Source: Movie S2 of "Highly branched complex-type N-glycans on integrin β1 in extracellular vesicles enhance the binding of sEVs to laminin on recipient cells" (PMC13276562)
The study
The authors alter the sugar chains on sEVs released by mouse B16 melanoma cells and test how this affects sEV interaction with laminin, on coated glass and on living recipient cells.

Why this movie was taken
It is one of a set comparing sEVs from differently modified B16 cells. Here the sEVs come from B16 cells lacking MGAT5 (labelled GnT-V KO), the enzyme that makes highly branched N-glycans. Green: single sEVs carrying a TMR-labelled Halo7 tetraspanin (CD81 in the main text, CD63 in the supplementary legend). Magenta: antibody-stained laminin on a living mouse embryonic fibroblast (iMEF), reconstructed by super-resolution dSTORM. One merged panel follows a title card; the authors added white arrows. sEVs were incubated with the cell for 30 min. Recorded at 33 frames/s, played at 5; each laminin frame pools 1002 raw frames (about 5 s), each sEV frame averages 6. Clock in seconds; scale bar 2 µm.

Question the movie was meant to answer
Where are these sEVs relative to laminin on the cell, and how do both behave over time?

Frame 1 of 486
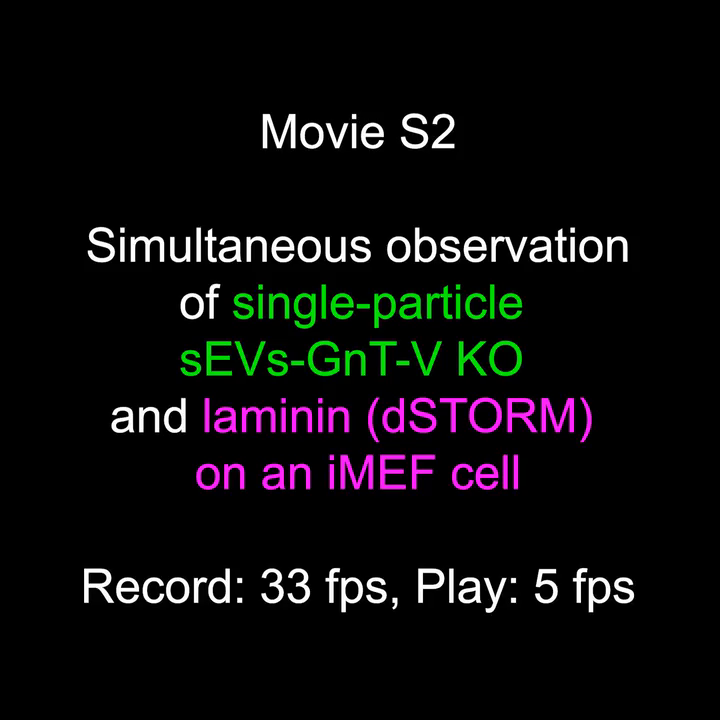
Small extracellular vesicles (sEVs) are membrane parcels, typically 50 to 150 nm across, that carry tetraspanins and integrins from the cell that released them. In other work, laminin-binding integrins such as α6β1 and α3β1, often partnered with tetraspanins, let sEVs attach to laminin, a matrix glycoprotein that fibroblasts hold at their surface through their own receptors. Integrins are heavily N-glycosylated, and their glycans can alter their folding, clustering, partners and ligand binding. GnT-V (MGAT5) adds the β1,6-linked GlcNAc branch that builds the larger multi-antennary N-glycans, so vesicles from knockout B16 cells should lack that branch on all their glycoproteins, not only integrins.

The experiment asks whether such sEVs still settle on laminin of a living fibroblast, and whether vesicle and laminin stay put or move. The tetraspanin-Halo7 signal follows each vesicle over fractions of a second, whereas each laminin image sums about 5 s, so quick laminin movements will be blurred. Stable overlap would suggest binding, but could also reflect attachment to a nearby receptor or vesicles already internalized beneath the laminin during the 30 min incubation.

Only the title card is shown, so the state of the cell, its laminin and the vesicles cannot yet be judged.

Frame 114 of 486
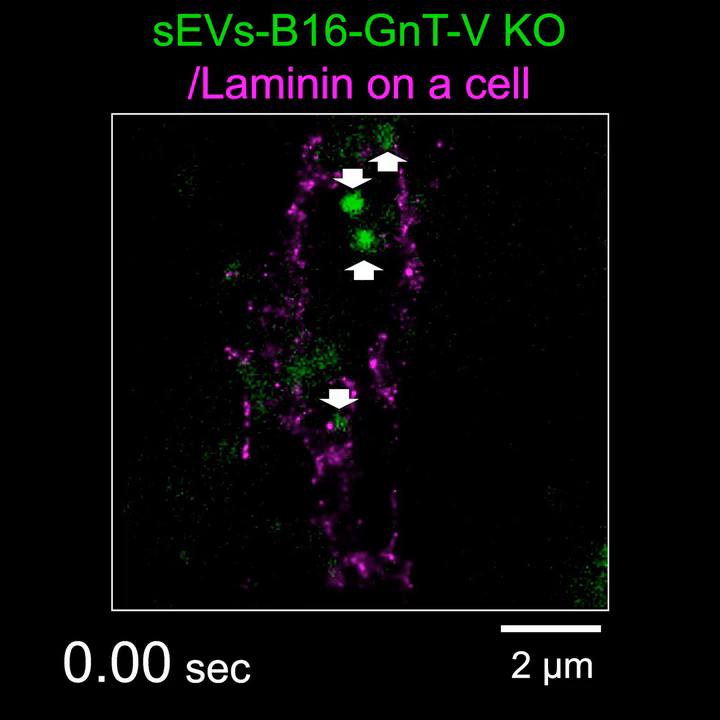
On this fibroblast, laminin forms a patchy, clustered network rather than an even coat. Its puncta line up in two irregular bands about 2 µm apart, which probably follow the borders of a narrow cell region or matrix fibrils, though without a membrane marker neither can be confirmed.

The GnT-V-deficient sEVs do not simply trace this network. The two brightest arrowed vesicles sit in the laminin-poor gap. The upper is about 0.5 µm from the tip of a short laminin spur (an arrow hides the space between), and the lower is about 0.8 µm from the nearer band and 0.3 µm from sparse puncta, so neither should touch the laminin that is visible. The topmost vesicle lies 0.2 to 0.45 µm from faint puncta, and the lowest has its centre only 0.1 to 0.2 µm from laminin, where contact is possible. In earlier work with this method, white arrows marked vesicles lying apart from laminin, beyond about 100 nm [PMC12042775], and these four probably carry the same meaning. Two fainter, unarrowed tetraspanin spots do overlap laminin, one on a small patch outside the left band and one on the cluster ending the network.

Vesicles in the gap could be held by other receptors, by laminin the antibody missed, or already be internalized. This is time zero, so mobility is still unknown.

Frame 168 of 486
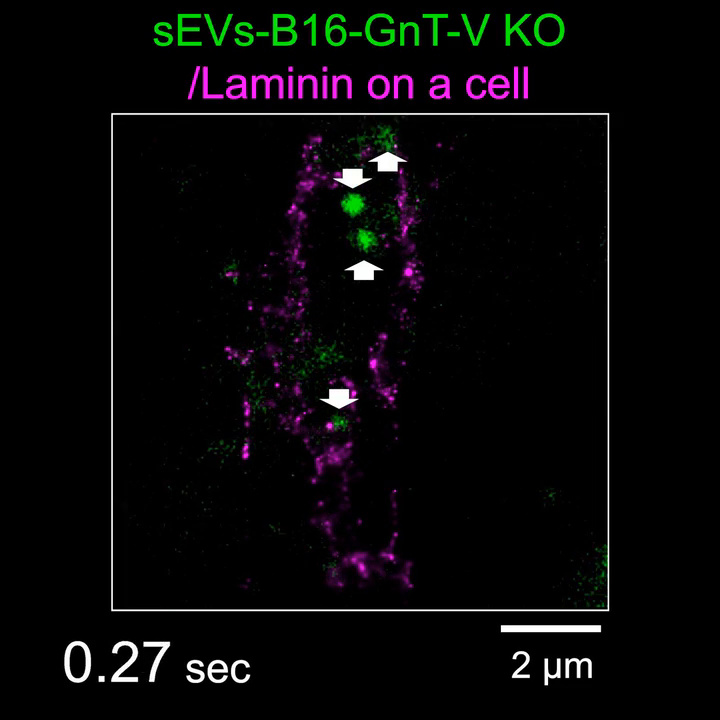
The arrowed GnT-V-deficient sEVs are being held in place: over 0.27 s all four stay at the same sites, with no drift beyond the noise of their blurred spots. A free 100 nm vesicle in water would be expected to wander about 2 µm in that time, so these are probably tethered to the cell or matrix, or confined in a slow intracellular compartment. The two vesicles in the laminin-poor gap are as still as those near laminin, so stillness alone does not identify laminin as the anchor.

Diffuse tetraspanin signal by the left laminin band thins gradually, losing roughly 40%. It probably comes from out-of-focus vesicles that are bleaching or moving deeper, and the frames cannot separate these. Laminin looks unchanged, but its roughly 5 s pooling makes that uninformative over this interval.

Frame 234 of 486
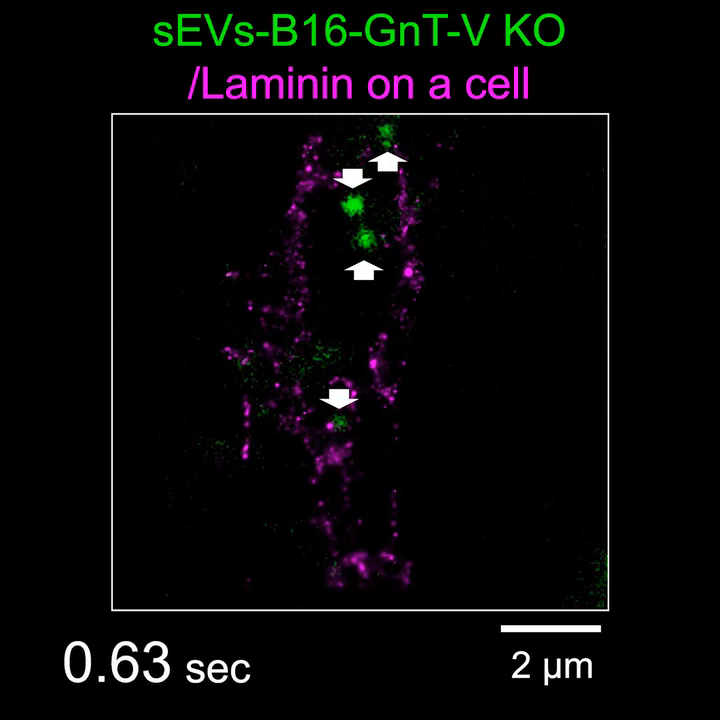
The arrowed GnT-V-deficient sEVs remain anchored through 0.63 s, and the longer wait narrows what could be holding them. The two bright vesicles in the laminin-poor gap shift by less than about 0.1 µm. A vesicle riding on a freely diffusing membrane receptor (roughly 0.1 µm²/s in other cells) would typically move about 0.4 µm over this interval, and motor-driven transport could carry it a similar distance. Their anchor is therefore probably slow: several receptors engaged at once, receptors tied to the cytoskeleton or matrix, or a stalled endocytic compartment. The dimmer vesicles also keep their sites, though less precisely. The lower gap vesicle holds its brightness until about 0.55 s, then starts to dim, losing about a quarter by 0.63 s.

The faint unarrowed tetraspanin spot that overlaps a small laminin patch outside the left band fades in place, while the laminin stays. Bleaching, detachment or a change in depth could explain this. At about 0.5 s a tetraspanin flash appears on the left laminin band for a single frame; a vesicle may have touched there briefly, but one frame is too little to establish it. Laminin puncta vary slightly in intensity, as expected from dSTORM blinking, but the bands keep their layout.

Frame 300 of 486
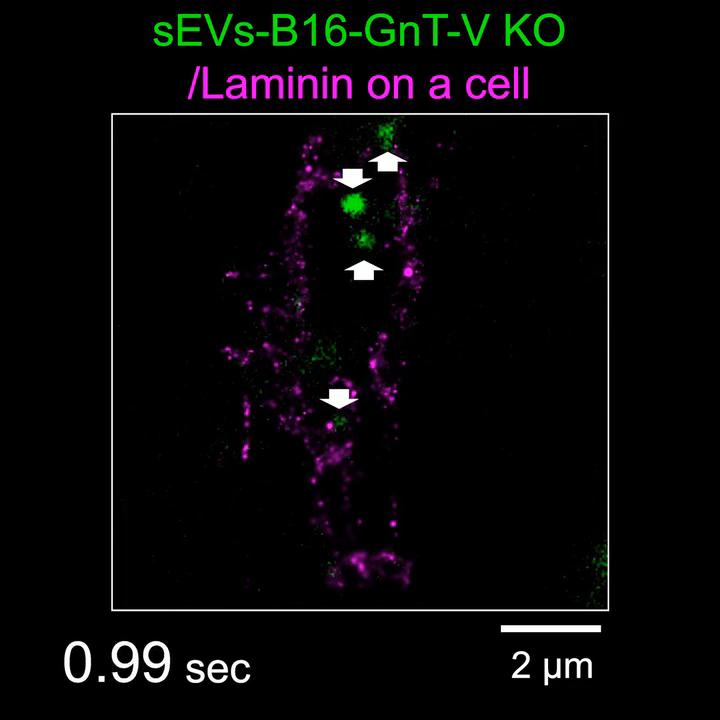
The GnT-V-deficient sEVs are still held at their sites at 0.99 s, and the two in the laminin-poor gap keep their spacing of about 0.7 µm. Neither comes closer to the laminin bands, which weakens the idea that they were briefly caught in the gap while moving along the surface toward laminin.

Their tetraspanin signals now go different ways. The lower gap vesicle loses about 40% of its signal without moving sideways, its upper neighbour stays bright, and the topmost vesicle brightens slightly in place. A general focus shift is therefore unlikely, although the upper vesicle is close to display saturation and could hide a small loss. The lower vesicle probably carries fewer labelled tetraspanins, so bleaching of a few TMR dyes would show more, though it could also be tilting or sinking away from the focal plane. The lowest arrowed vesicle, beside laminin, weakens only slightly, so brightness changes do not simply follow distance from laminin. A second single-frame flash appears on the left laminin band at 0.99 s, at the site of the first, again too brief to call binding.

Laminin keeps its layout. A few puncta brighten or fade, notably in the thin row toward the lower end, which fits dSTORM blinking better than laminin turnover.

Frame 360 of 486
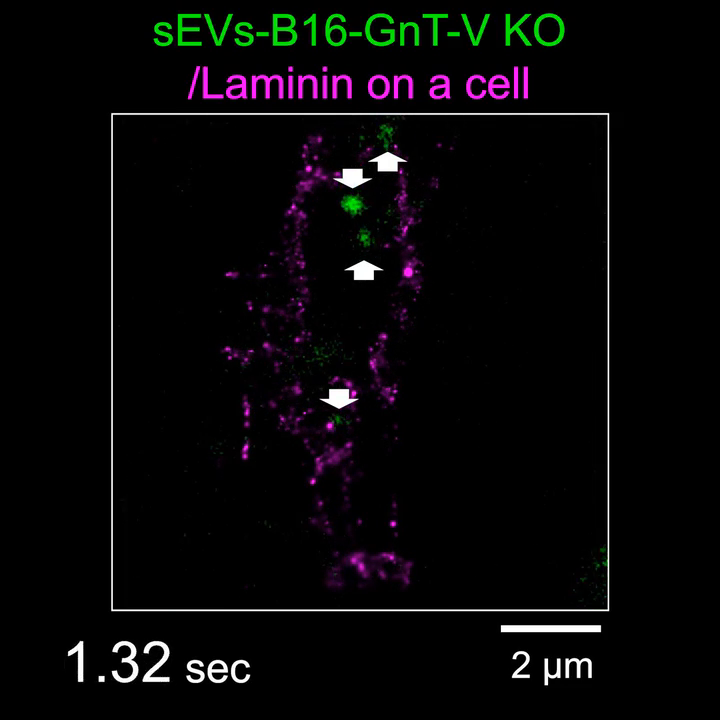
The GnT-V-deficient sEVs stay anchored through 1.32 s while three of the four arrowed vesicles lose tetraspanin signal. The upper gap vesicle dims by about a quarter, the topmost by a third and the lower gap vesicle by half, while the lowest one, beside laminin, hardly changes and the diffuse signal by the left band falls only a little. A shared change of focus should affect these together, so TMR bleaching remains the simpler explanation, with depth changes of single vesicles possible. None moves detectably toward or away from laminin.

The manner of fading is informative. A detaching vesicle would probably vanish abruptly or leave its site, and one fusing with the fibroblast membrane should spread its tetraspanins outward. The gap vesicles instead fade as compact spots, so neither is evident, though slow sinking or endocytosis remains possible. The faint unarrowed spot on the laminin cluster ending the network behaves differently: it disappears within one frame at about 1.05 s while the cluster stays, which could be detachment or bleaching of its last active dye.

Laminin keeps its layout, with only minor puncta flicker, so the separation between the gap vesicles and the main laminin bands persists.

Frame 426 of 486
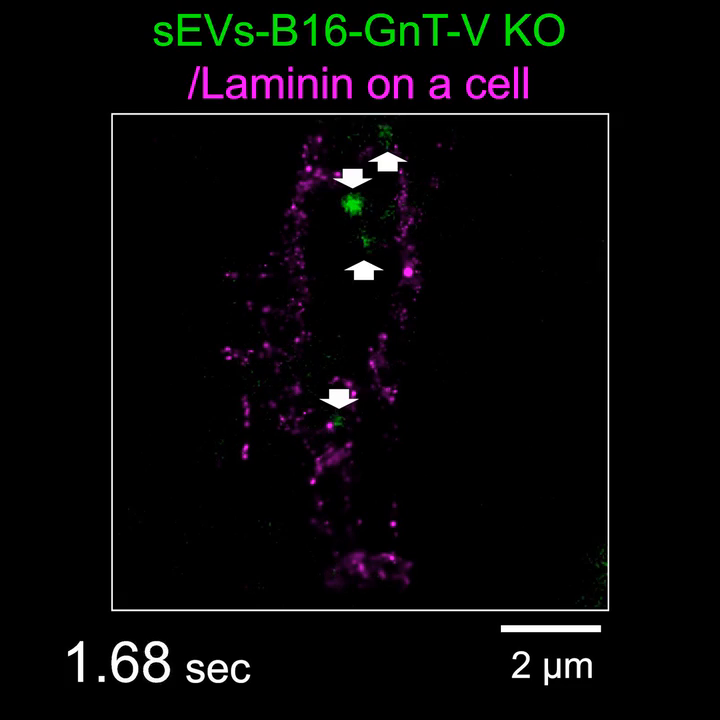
The GnT-V-deficient sEVs are still anchored at 1.68 s, but their tetraspanin signals follow separate courses. The upper vesicle in the laminin-poor gap holds the lower level it reached by 1.32 s, so its earlier dimming was a lasting loss rather than a flicker. The topmost vesicle loses nearly half its signal, the lower gap vesicle thins to a few specks, and the lowest one, beside laminin, flickers but persists. Such uneven losses fit TMR dyes bleaching vesicle by vesicle better than one change of focus, though any single vesicle could be sinking, and the lower gap vesicle could be detaching. It has not moved more than about 0.05 µm, within the uncertainty of so sparse a signal.

The diffuse tetraspanin patch inside the left laminin band has also nearly gone, without visible transfer onto laminin. Faint signal between the gap vesicles and the right band stays at a low level without condensing into a spot, so no arriving vesicle can be claimed. Laminin keeps its layout, so nothing suggests the gap vesicles are being drawn to it.

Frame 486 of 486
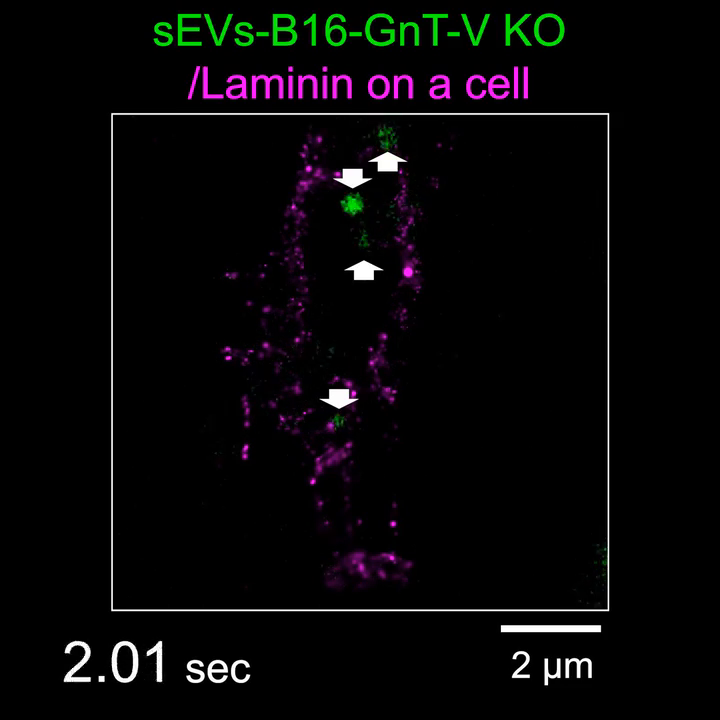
The GnT-V-deficient sEVs end the recording as they began, held at fixed sites for 2.01 s. The brightest vesicle remains in the laminin-poor gap, and residual tetraspanin signal persists at its lower neighbour's site, so full detachment by 1.68 s now looks unlikely. The topmost vesicle brightens again in place, by close to half, and the lowest one persists, which fits dye or depth fluctuation better than steady release.

Laminin keeps its layout, although the punctum beside the lowest vesicle dims by about a quarter at the end, and the whole laminin signal is about a third weaker than at the start, probably because fewer dyes are still blinking. Much of the stable layout is built in: in earlier work with this method the 5 s laminin window slid forward by only 6 camera frames per image [PMC12042775], so if the same was done here the first and last images share about 60% of their data. Slow laminin movement is therefore not excluded.

Stable anchoring does not seem to require visible laminin: two of the four arrowed vesicles stay well away from the main bands. Whether losing β1,6-branched N-glycans causes this needs wild-type sEVs and many more vesicles; other receptors, undetected laminin or internalization remain possible.

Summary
SEVs carry integrins that, in other work, bind laminin held on the recipient cell, and MGAT5 loss should remove the β1,6 branch from their N-glycans. Here the fibroblast's laminin formed two clustered bands about 2 µm apart, joined by sparser puncta. From 0 to 2.01 s, the four arrowed vesicles kept their sites within about 0.06 µm, or 0.1 µm for the dim topmost one. That is far less than free diffusion would allow, so each is probably tethered to the cell or matrix, or confined in a slow endocytic compartment. Two sat in the laminin-poor gap, and two lay within a few hundred nanometres of laminin. Two fainter unarrowed spots overlapped laminin; one faded by about 0.6 s, and the other vanished abruptly near 1.05 s.

The arrowed signals diverged. The upper gap vesicle dropped by about a quarter after 1 s and then held; its lower neighbour was fairly steady until about 0.55 s and then lost most of its signal; the topmost rose, fell and partly recovered; the lowest weakened mainly in the first second. TMR bleaching, with some depth change, probably explains this. No spreading signal suggested membrane fusion. Laminin kept its layout while its total signal fell by a third, as expected when fewer dSTORM dyes blink.

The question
Partly. The arrowed sEVs show no clear overlap with laminin: at the start one is about 0.5 µm from the nearest visible spur and another about 0.3 µm from sparse puncta and 0.8 µm from the nearer band. The topmost lies 0.2 to 0.45 µm from faint puncta, and the lowest 0.1 to 0.2 µm from laminin, where contact is possible but unproven. Earlier work with this method used white arrows for vesicles apart from laminin [PMC12042775]; all arrows here are of that kind, whereas in the companion movie of intact-B16 sEVs most are of the kind that work used for laminin-adjacent vesicles. Frames 168, 300, 360 and 486 (0.27 to 2.01 s) show vesicle sites unchanged. Laminin also appears stable, but if the 5 s windows slide as in that work, the first and last share about 60% of their data, so its movement is poorly tested. One cell per condition and few vesicles mean the movie cannot show that lost branching changed laminin binding, nor whether vesicles were internalized.

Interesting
1. Two gap vesicles stay immobile about 0.7 µm apart. Heparan sulfate proteoglycans or another receptor may anchor them, or they may already be endocytosed. Fibronectin is a weaker candidate, because sEVs from four tumour lines bound it poorly [PMC12042775]. Immobility is clear; the anchor is a guess. Receptor blocking, heparinase, and an acid wash or pH-sensitive tag would separate these.

2. Neighbouring vesicles lose tetraspanin signal unequally (0.55 to 2.01 s). They may carry different tetraspanin copy numbers, or one may be sinking. The companion movies, with differently modified sEVs, also lose most of their tetraspanin signal within 2 s, which favours bleaching over an effect of the missing branch. Counting bleaching steps on glass, and three-dimensional tracking with a second membrane dye, would test it.

3. Laminin forms paired bands and straight rows of puncta. Bands could mark cell borders, and rows retraction fibres or matrix fibrils, though bivalent antibodies on living cells can also cluster their target. The pattern is clear; its origin is not. Tagged laminin or Fab labelling, imaged with membrane and actin markers, would help.

